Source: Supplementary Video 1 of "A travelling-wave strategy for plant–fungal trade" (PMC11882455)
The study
The authors grow mycorrhizal fungi with carrot root organ cultures in two-compartment Petri plates. The root is confined to one compartment; fungal hyphae can cross a barrier into a root-free compartment lined with cellophane, where growth is nearly two-dimensional. An imaging robot photographs the plates repeatedly, and software extracts the network of hyphae.

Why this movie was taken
It illustrates the network extraction over the first 112 h. It shows a computed skeleton, not raw microscopy: lines are traced hyphal segments on a plain blue-purple background. The colour of each segment codes its time of appearance, not a fluorescent marker; no colour key is visible in the frames supplied. Single panel. Images were typically taken every 2 h at 2x and stitched. Clock in hours at top left (25 h in the first usable frame, 112 h in the last); scale bar 5 mm. The caption does not name the strain; it is probably Rhizophagus irregularis A5, the main strain in the paper.

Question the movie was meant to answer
How does the layout of the hyphal network in the root-free compartment change over time and across space?

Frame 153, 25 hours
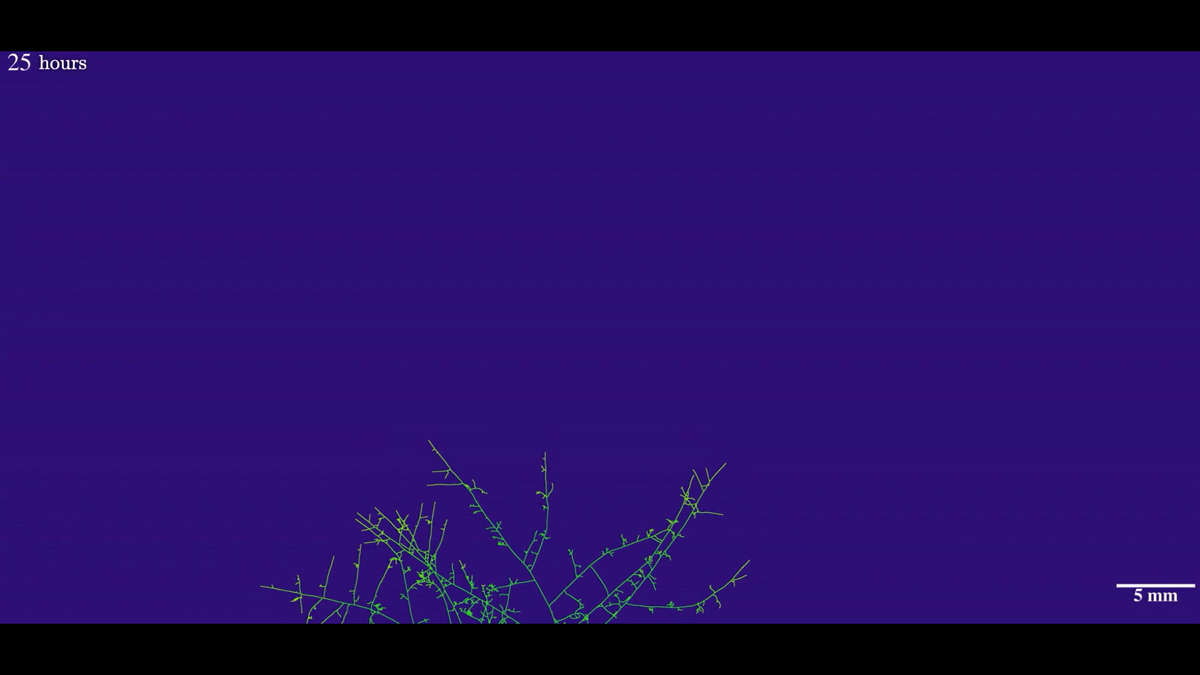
An arbuscular mycorrhizal fungus is beginning to explore the root-free compartment, fed from behind by its carrot root host. From other work, this fungus is an obligate symbiont: it receives lipids and sugars from the root (PMC5559270) and returns phosphate absorbed by its external mycelium. The hyphae are largely unpartitioned tubes that extend at their tips, while cytoplasm streaming both ways carries carbon outward and nutrients home. Long runner hyphae claim new ground, finer side branches enlarge the absorbing surface, and fusion between hyphae can close loops. Every new length costs host carbon, so the experiment asks how the fungus divides growth between advancing and filling in.

At 25 h, the colony is a sparse, uneven fan about 31 mm wide. Several hyphae enter along one edge of the view, presumably the side facing the barrier, and the farthest tips lie nearly 12 mm in from it. Runners already carry many short laterals, so branching follows close behind extension. The mesh is densest near the entry edge, where hyphae have had longest to branch, and the segment time code changes toward the tips, as apical growth predicts. Most of the compartment is still uncolonized. The skeleton shows neither streaming nor hyphal width, and crossing lines need not be fusions.

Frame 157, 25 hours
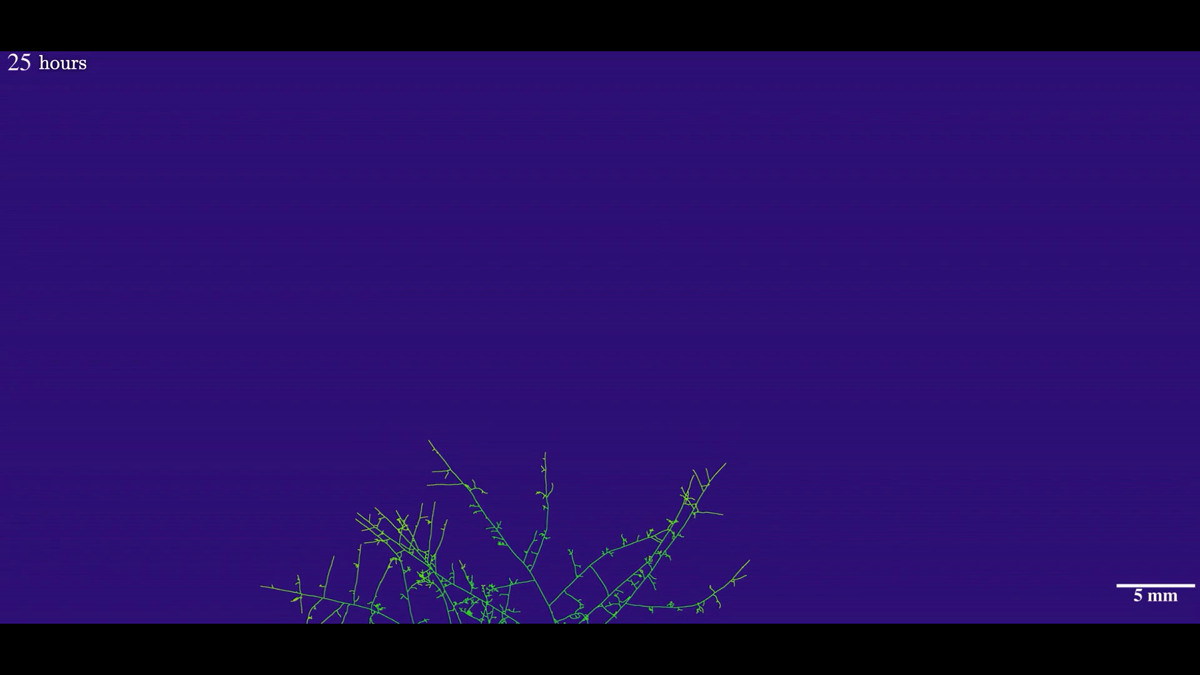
The fungal network shows no growth here: every runner tip, lateral and junction stays where it was, and the clock still reads 25 h. This is the same time point held over several movie frames, so it does not mean the hyphae paused. In this movie the traced network is redrawn only about once an hour, so whatever the tips did between redraws is invisible, and growth can only appear as a step when the next network is drawn. In the living colony, tip extension and streaming presumably continued. The unchanged skeleton therefore gives no information yet on how the fungus splits its carbon between advancing runners and filling in behind them.

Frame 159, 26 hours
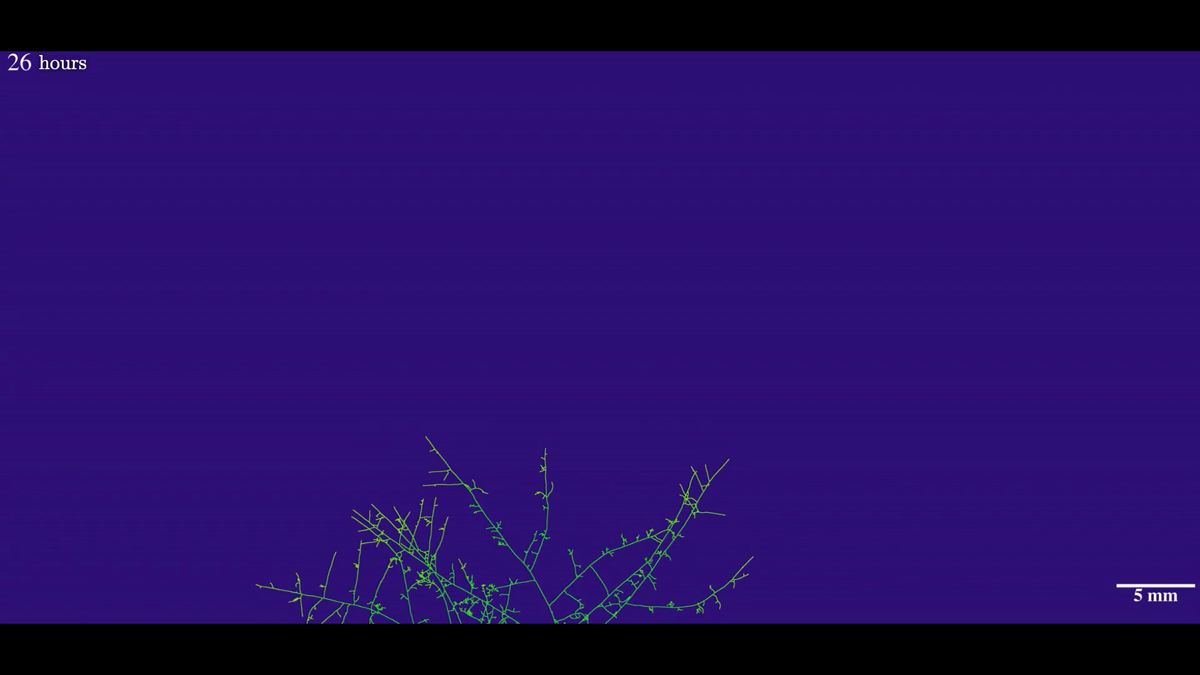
The leading hyphae are extending at their tips while new laterals start close behind, so the fungus is advancing and branching at once. In the left part of the fan, several runner tips move about 0.3 mm farther along their existing headings between clock hours. That is a plausible apical growth rate, though the whole-hour clock makes it rough. The similar step in neighbouring runners suggests that none is yet strongly short of carbon, but streaming supply is not visible here.

Short new stubs appear within roughly half a millimetre of some tips, so branching begins soon after new tube is laid down. Older laterals lengthen only slightly, and the overall architecture is retained. On the left flank, a lateral closes a gap of about 0.2 mm and now meets an upright hypha near its tip. This could be the start of a fusion that closes a loop, or merely contact or crossing, which the skeleton cannot distinguish.

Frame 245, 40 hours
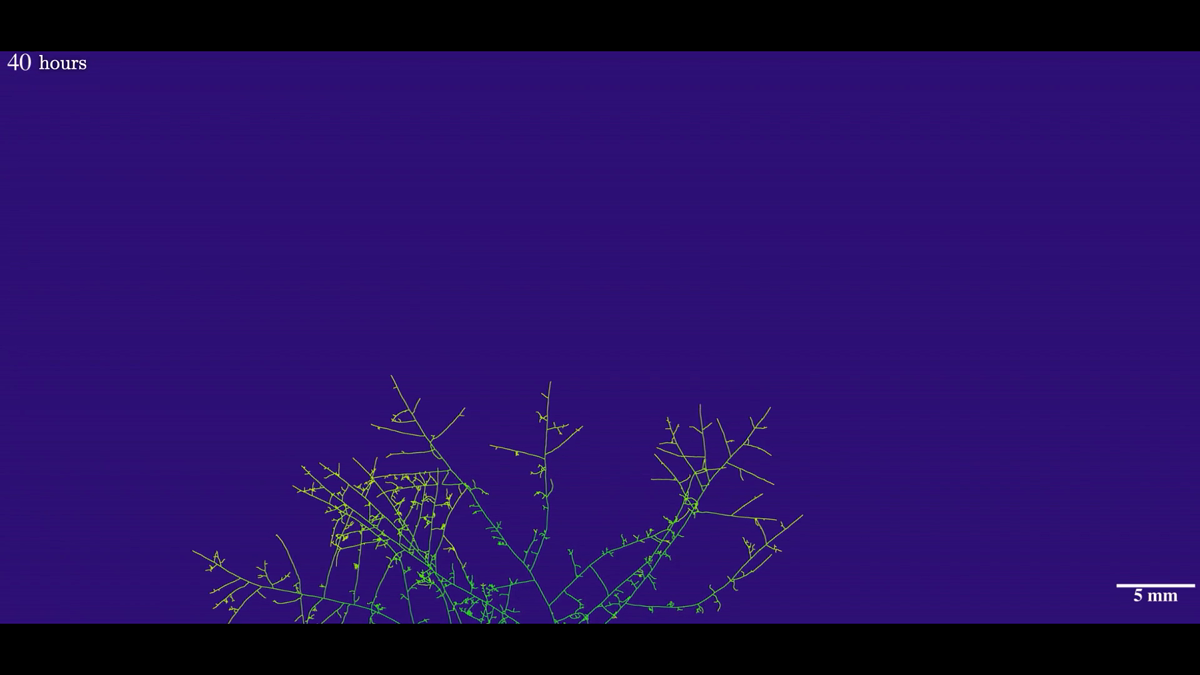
The fungus is advancing at a steady pace and filling in mainly just behind its tips. Leading runners across the fan each gained 4 to 4.5 mm in 14 h, about 0.3 mm/h with no visible slowing, confirming the earlier rough rate and taking the front to nearly 16 mm. Some laterals keep pace: one on the middle runner, visible from about 28 h, is already some 3.5 mm long, which is also about 0.3 mm/h, so it behaves like a new runner. Such similar speeds suggest that tip extension sets the limit, with carbon supply still adequate.

New branches cluster in recently laid hyphae, while many older laterals nearer the barrier remain short stubs. This weakens my earlier link between density and time available to branch; branching probably depends on a limited growth window, local nutrients or carbon routing. On the left, laterals from a neighbouring runner grew into the branched cluster and sprouted short side branches, producing a tight mesh from about 35 h. Fusion there is possible but unproven.

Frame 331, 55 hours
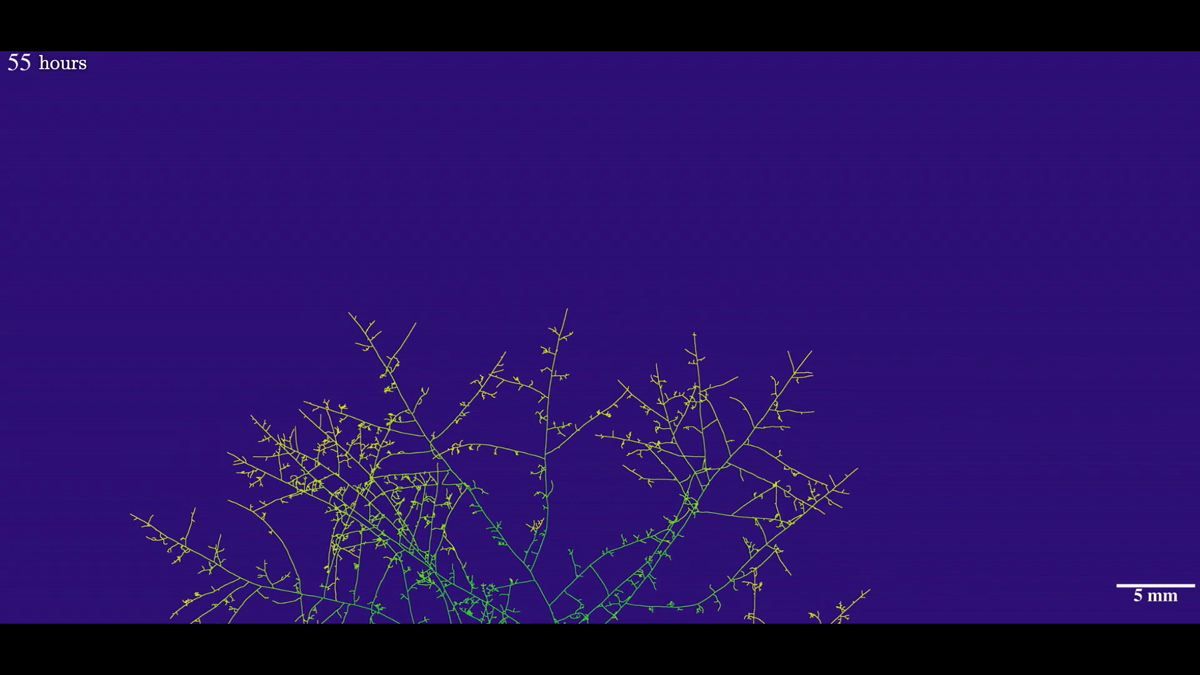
The fungus keeps its front moving at constant speed while laterals begin to bridge the open gaps between runners. Leading tips in the centre and on both flanks each gain about 4.5 to 4.8 mm in 15 h, again about 0.3 mm/h, and the front reaches roughly 20 mm. Tips of the crowded left cluster advance as fast as isolated runners, so local crowding is not slowing extension.

Laterals of the middle runner reach the left runner and the left runner's own long lateral, while another reaches the right cluster, all by about 55 h. Fusion there would give streaming alternative routes, but these may be mere crossings; one lateral extends past its meeting point.

Older hyphae near the barrier add little apart from a late tuft on the middle runner, so branching stays concentrated in young hyphae, like a growth zone travelling outward. This probably limits carbon spent on already explored ground. Near 50 h an upright hypha almost 4 mm long below the right flank, and a branched one beyond it, both appear whole between two hourly redraws. No tip here grows that fast, so tracing probably picked them up late; the outer one may come from a separate entry.

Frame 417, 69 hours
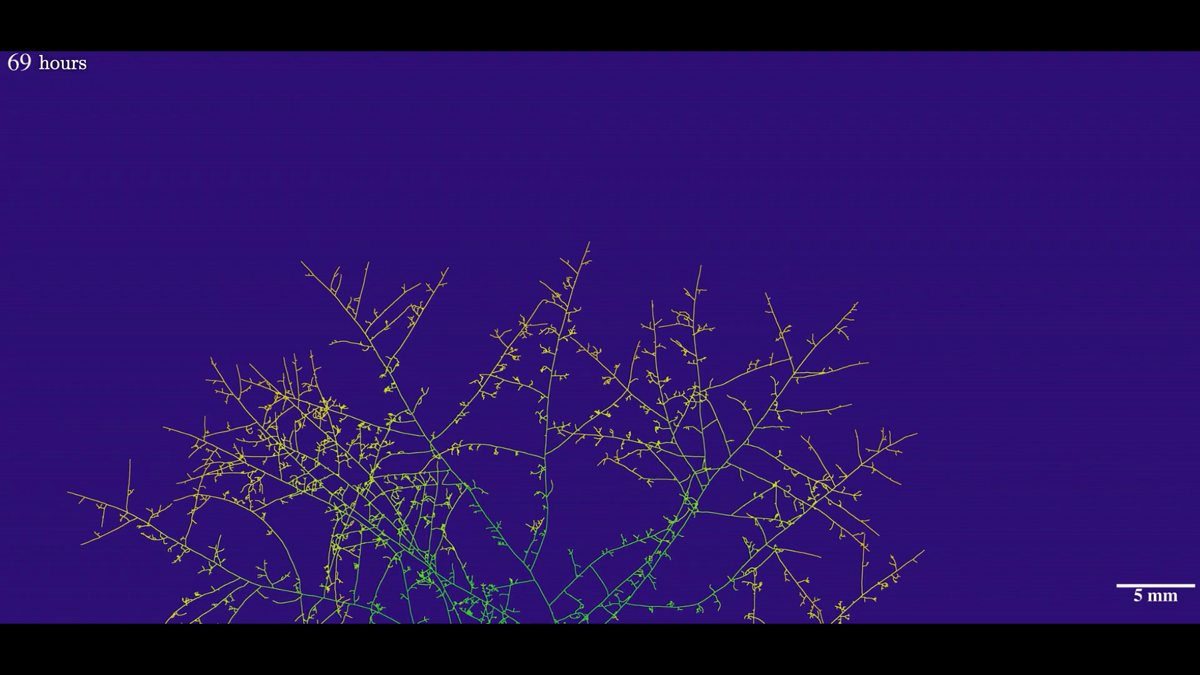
The fungus keeps advancing at an unchanged rate while the hyphae just behind its front knit neighbouring runners together. Leading tips, including those in the crowded left cluster and the late far-right entrant, each gain about 4.2 to 4.5 mm in 14 h, still about 0.3 mm/h, and the front reaches nearly 25 mm. As the number of growing tips rises without slowing any leader, host carbon is probably still reaching the margin adequately.

Laterals differ in fate. From about 64 h the left cluster sends several nearly parallel laterals into open ground, and the left runner's laterals become long and straight, whereas many on the middle runner stay short tufts. By 69 h laterals from both sides converge on the middle runner. On the left flank, a lateral meets the arched hypha around 61 to 64 h, and growth appears to continue past the contact, which favours crossing over fusion there.

The oldest network hardly changes, and its large gaps stay empty, so the fungus does not fill all the ground it has passed.

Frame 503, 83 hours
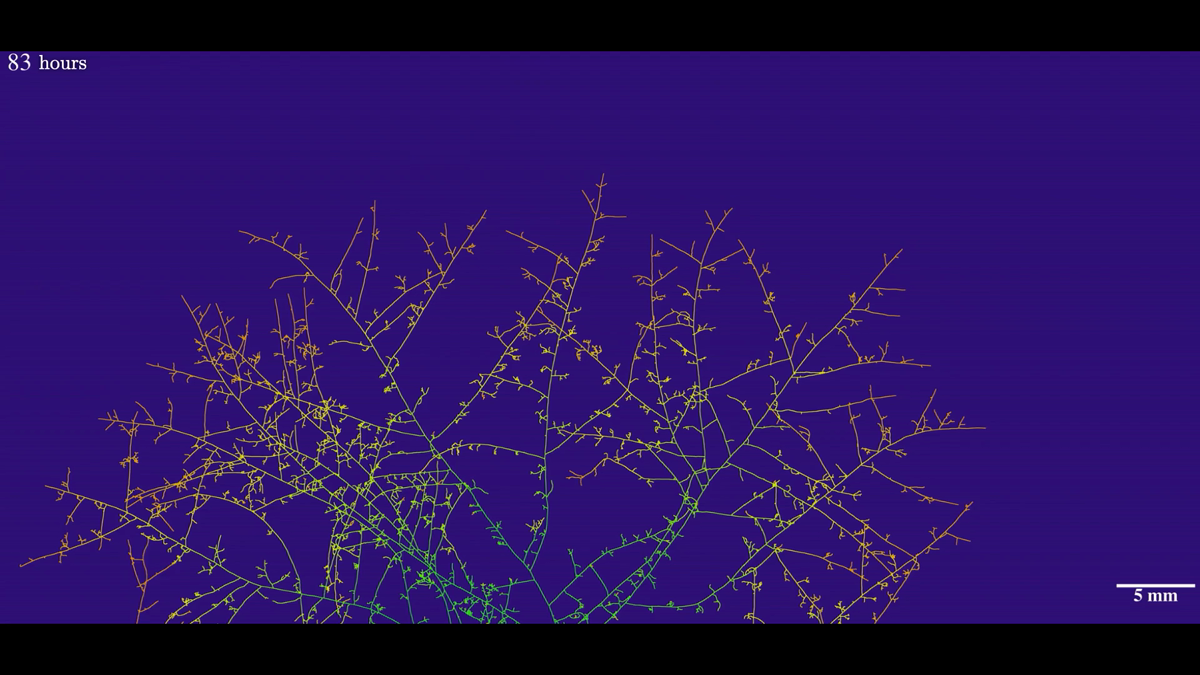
The fungus is still pushing its margin outward at an unchanged rate, but its tips no longer all behave alike. Most leaders, including those in the crowded left cluster, gain 4.2 to 4.5 mm in 14 h, again about 0.3 mm/h, bringing the front to roughly 29 mm. On the far-left hypha, however, one tip stops around 74 h after about 1.5 mm while its sister gains more than 4 mm. That points to local arrest rather than carbon shortage along the shared trunk.

Contacts keep forming just behind the front. On the left, an upright lateral reaches a cluster hypha at about 77 h; the cluster hypha keeps growing. Cluster laterals reach the same upright by about 81 h. Fusion remains unproven.

The left cluster's young hyphae sprout dense tufts, while the oldest network barely changes. One lateral does enter the central gap, by about 2 mm, so such gaps are not closed to growth. Two branched hyphae appear whole between hourly redraws, one about 5 mm long on the right flank at 72 h and one of similar length beneath the far-left hypha at 82 h. At 0.3 mm/h no tip could have laid them in that time, so tracing probably picked them up late.

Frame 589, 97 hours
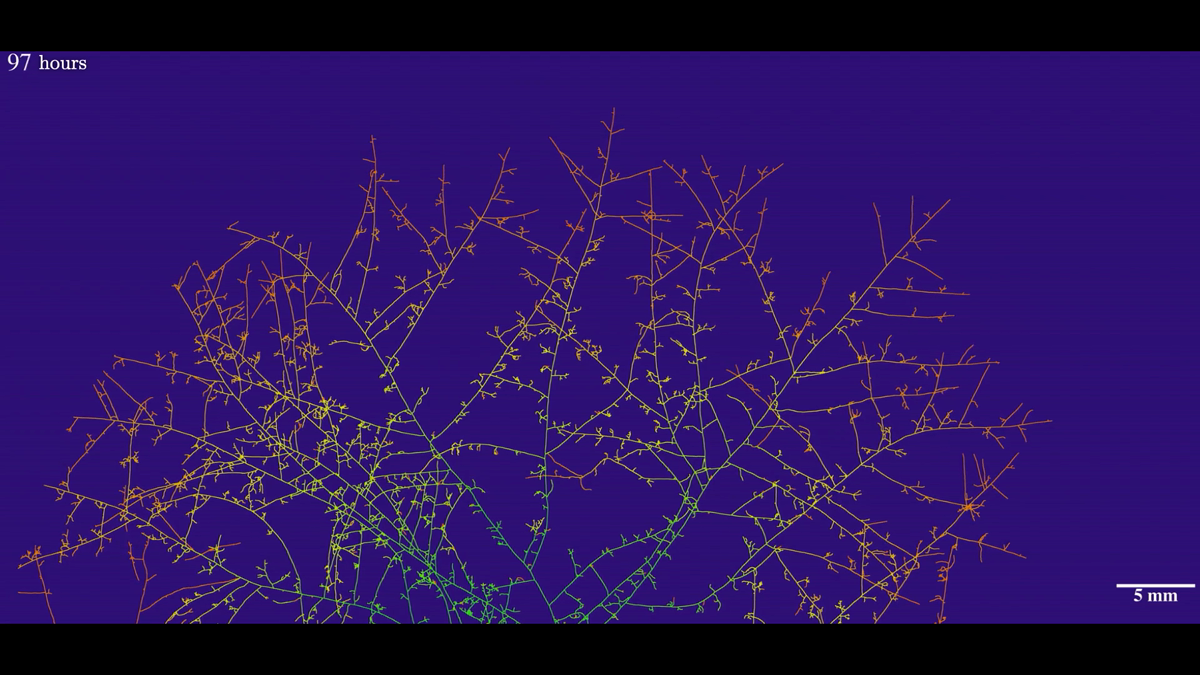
The fungus splits into two behaviours: central and right-hand runners keep extending about 4.0 to 4.4 mm in 14 h, still about 0.3 mm/h, while left-side leaders stop one after another. The lower far-left tip halts at about 84 h, the left runner's outer branch and a cluster hypha at 86 to 87 h, and three more cluster tips between 88 and 93 h, all after near-normal speed. Their endpoints lie along one smooth arc with roughly a Petri dish's curvature, so they have probably met the dish wall or cellophane edge; carbon shortage should not produce such an outline. The tip that stopped at 74 h ended about 1 mm inside this arc, so its arrest may have a separate cause.

Stopped tips sprout tufts or small side branches, which may be a response to arrest. Near the left runner's outer tip, a branch turns back along the arc and meets a branch of the crowded cluster at about 92 h, but it was already a stub at about 82 h, so arrest did not start it. The cluster's upright hyphae meet another of that runner's laterals by 88 h, pass it and branch profusely.

The hypha in the central gap reaches the middle runner's trunk by about 91 h and is more than 1 mm past it by 97 h, bridging old ground and favouring crossing over fusion.

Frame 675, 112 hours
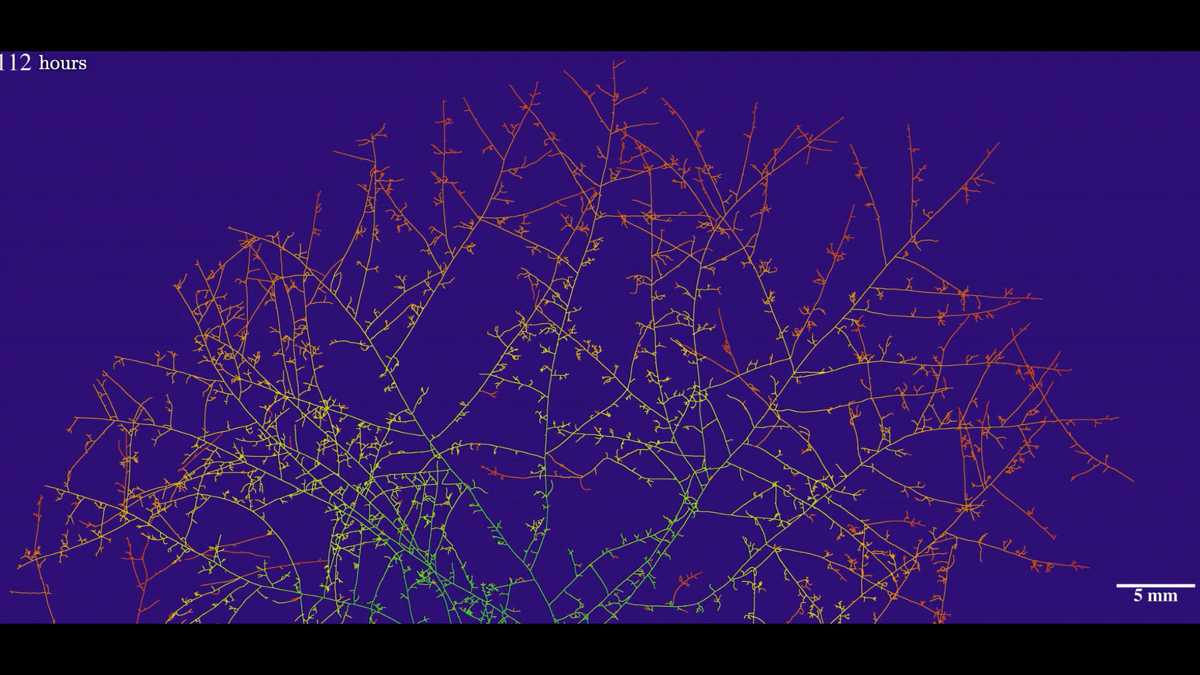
The fungus still advances wherever ground stays open, but more of its margin toward the centre is being arrested. Right-hand leaders gain about 4.0 to 4.8 mm in 15 h, again about 0.3 mm/h. The central leader keeps that pace, then stops near 107 h, and an upright runner left of it gains under 1 mm. Both endpoints roughly continue the arc of stopped tips, supporting a physical edge over carbon shortage, although the central tip also lies near the edge of the view. Several tips between these two still grow at about 0.3 mm/h up to 112 h and have only now come within about 0.6 mm of the arc, which also fits an edge.

Branching follows on the right, where young laterals knit a mesh; one oblique lateral meets its neighbour near 102 h and a tuft forms there, perhaps after fusion. The hypha that crossed the middle trunk now extends about 4 mm beyond it, again favouring crossing there.

Old ground gains only scattered laterals, so density levels off behind the front. A roughly 7 mm far-right hypha appears whole between two hourly redraws at about 99 h, and its outer 2 to 3 mm later come and go in the trace. Tracing of it is incomplete, so its growth cannot be judged.

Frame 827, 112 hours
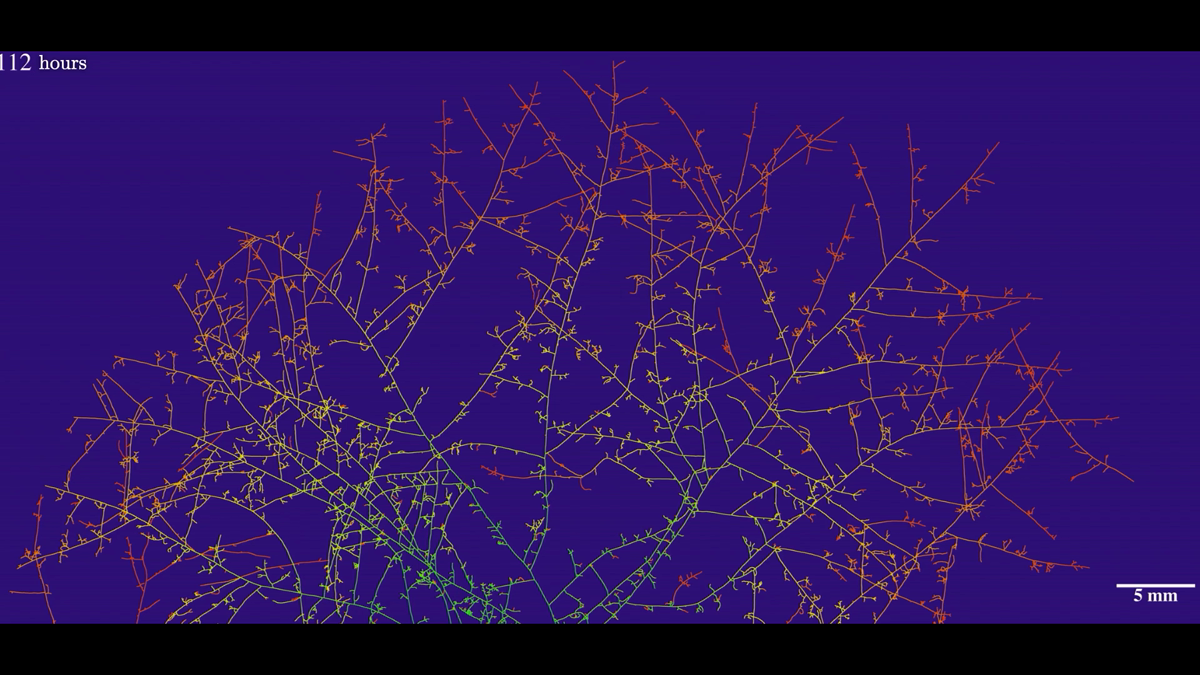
The fungal network shows no growth in this interval: every tip, tuft and junction is unchanged and the clock stays at 112 h. This is the last traced time point held on screen, so it is not evidence that the remaining runners stopped.

The fixed layout does let me test the edge idea. Nine stopped tips, from the left flank round to the central leader, fit a circle of roughly 44 mm radius to about 0.1 mm, close to that of a standard Petri dish; only the tip that stopped at 74 h falls about 1 mm inside it. One right-hand leader has come within about 0.5 mm of the circle and several others still lie about 3 to 4 mm inside. This strengthens the case for a physical boundary over failing carbon supply, although the edge itself is not drawn. The circle's centre lies some 8 mm behind the entry edge of the view, so if the barrier crosses the dish centre it is out of view.

Overall, the fungus advanced at about 0.3 mm/h wherever ground stayed open, branched mostly in young hyphae just behind its tips, and left older gaps largely unfilled. That pattern probably spares host carbon for exploration; the skeleton cannot show carbon flow or prove fusion.

